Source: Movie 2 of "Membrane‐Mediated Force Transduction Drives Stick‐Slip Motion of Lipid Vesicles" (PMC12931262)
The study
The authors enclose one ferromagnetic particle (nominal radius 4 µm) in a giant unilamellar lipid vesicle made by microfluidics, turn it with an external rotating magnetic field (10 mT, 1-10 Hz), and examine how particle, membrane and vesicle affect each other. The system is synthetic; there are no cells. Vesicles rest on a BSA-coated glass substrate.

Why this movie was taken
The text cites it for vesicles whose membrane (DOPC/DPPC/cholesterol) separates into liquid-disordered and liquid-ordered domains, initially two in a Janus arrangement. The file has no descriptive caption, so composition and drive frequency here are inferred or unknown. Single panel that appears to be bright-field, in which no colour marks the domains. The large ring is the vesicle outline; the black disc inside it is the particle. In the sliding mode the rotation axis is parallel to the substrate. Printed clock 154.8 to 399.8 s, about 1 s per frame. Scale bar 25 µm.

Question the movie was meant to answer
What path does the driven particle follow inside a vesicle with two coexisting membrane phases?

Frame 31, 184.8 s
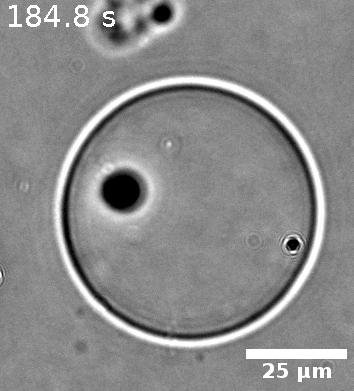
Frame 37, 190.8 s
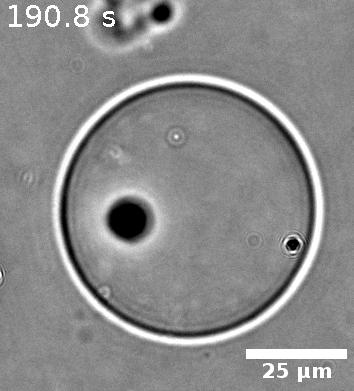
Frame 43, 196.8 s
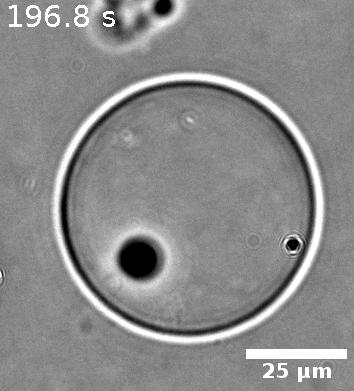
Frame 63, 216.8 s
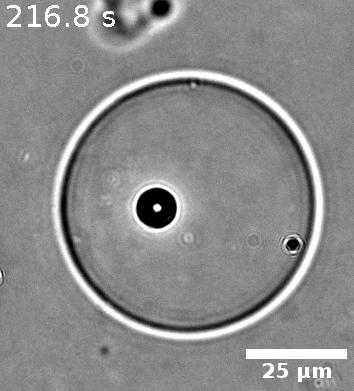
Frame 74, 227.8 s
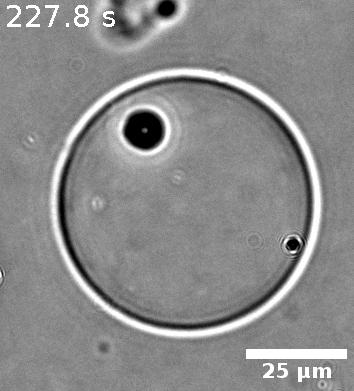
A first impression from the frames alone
The particle may be carried in the sense opposite to ordinary rolling. Seen: bright specks move with the particle when it has a bright centre and against it when it is dark and blurred; the clearest dark blur moves the way the low particle moves. Inference: one circulation runs in opposite directions in the upper and lower halves, and the particle orbits with it. If that circulation has the same sense as the spin, which is the simplest way to drive it, a low particle travels opposite to a sphere rolling on a fixed floor. A fluid membrane that yields under the particle would make this possible. The spin direction is not visible.

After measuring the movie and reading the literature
Confined spinning particle travels opposite to rolling
A magnetically spun bead inside a lipid vesicle moves along the vesicle floor in the opposite direction to a free bead rolling on glass; this is true, but the source paper already states it, draws it and shows it with a free-bead control.

A sphere spun about a horizontal axis on glass rolls forward by wall shear. Does the particle sealed in this vesicle go the other way on its low passes, and do the drifting specks say so? Spin phase and speck height cannot be read from this movie, so the answer leans on the authors' Movie 1.

The particle goes up the image with a bright centre in 4 of 4 passes and down with a dark centre in 4 of 4. It is slower when dark (5.6 against 8.6 px/frame), while the vesicle's own upward drift is on average faster (0.36 against 0.19 px/frame near mid-vesicle). That is the authors' signature of the bottom. One upward pass drifted faster than one downward pass, so this marker is good but not perfect.

Bright specks have an upward component in 12 of 12 moving dark-phase tracks, some of them fragments of the same specks. In the bright phase only a handful are usable, two of them strong, and these go up with the particle. So the specks keep going up and the particle reverses. The best dark blur goes down, as the low particle does, but largely while the particle is high. This is compatible with circulation of one sense, not proof of it. Exterior specks also drift up, and a few slow tracks went the other way.

Movie 1 supplies the missing control. One free particle climbs the image while the confined particle descends when dark in 36 of 36 passes and ascends when bright in 36 of 36. Movies 6 and 7 show the same pairing of focus and direction, without a free particle. The low confined particle thus travels opposite to ordinary rolling.

The proposed cause is the weak part. The first reader suggested that a yielding membrane permits the reversal and that a stiff wall would restore rolling. The paper reports the same sliding in solid-like PEG-PLA vesicles and assigns it to pressure from wall curvature. Microrollers also reverse in rigid circular channels (PMC9586970). I could not measure a solid vesicle myself.

The headline is not new. Section 2.1 states it, Fig. 1A draws it and Movie 1 shows it. Membrane flow is plotted in Fig. 6A,B and modelled in Fig. S7. Only the specks of Movie 2 go unmentioned. The finding is real and right about direction, very probably wrong that membrane yielding is needed, and already published in its source.

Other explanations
1. Membrane yielding causes the reversal (first reader). For: fluid vesicles give longer travel per turn than PEG-PLA, especially at the top (Fig. 2B). Against: the paper reports sliding in solid-like PEG-PLA vesicles too, and a microroller reverses in a rigid printed circular channel at 100 Hz though not at 1 Hz (PMC9586970). No PEG-PLA movie is available, so I could not measure this. Yielding alters magnitude; probability that it sets the sign 0.07.

2. The low particle rolls normally and dark means high. For: one upward pass had faster vesicle drift than one downward pass. Against: slower particle and faster mean vesicle drift when dark, and a dark-centred free particle on glass in Movie 1. Probability 0.04.

3. Upward specks are mostly in external water. For: 9 of 9 moving bright exterior specks also drift up. Against: the clear inside-outline tracks are faster (about 2-5 px/frame) than the exterior ones (about 1-2), and the dark blur goes the other way. Specks above or below the vesicle would still lie inside the outline, so this stays open. Probability that it explains most tracks 0.25. The headline does not depend on it.

4. Specks are membrane defects on the dipolar vortices of Fig. 6A/S7, not one single circulation. Seen in the authors' Movie 7 tracks; cannot be separated here without speck height. Probability 0.45.

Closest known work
PMC12931262 (source, opened): same system, same opposite sense, with mechanism and control movie. Left as new: only that specks and a blur in Movie 2 are compatible with it.

PMC9586970 (opened, passages): a microroller in rigid circular microchannels reverses at high frequency, with simulations. Same: curved confinement reverses rolling. Differs: rigid open tube, high frequency, no membrane.

PMC12407311 (opened, passages): a rotating magnetic cluster in an oil droplet drives internal flow and the droplet rolls. Same: encapsulated rotor moves its container. Differs: oil droplet; passages read do not give the cluster's sense relative to rolling.

The authors' solid-vesicle study (their ref. 33) was not found in the open search and is known only through the source paper.

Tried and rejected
A strict blob tracker gave only 8 tracks; loosened, it gave 47, many nearly static or fragmentary. Outside tracking picked up scale-bar lettering and was filtered. A threshold tracker failed on Movie 6 (33 of 491 frames); background subtraction fixed it (479). Flow speed by particle phase was not attempted: too few tracers. Per-pass vesicle drift did not separate the two directions perfectly. Movies 3-5, which are about domains, were not opened.

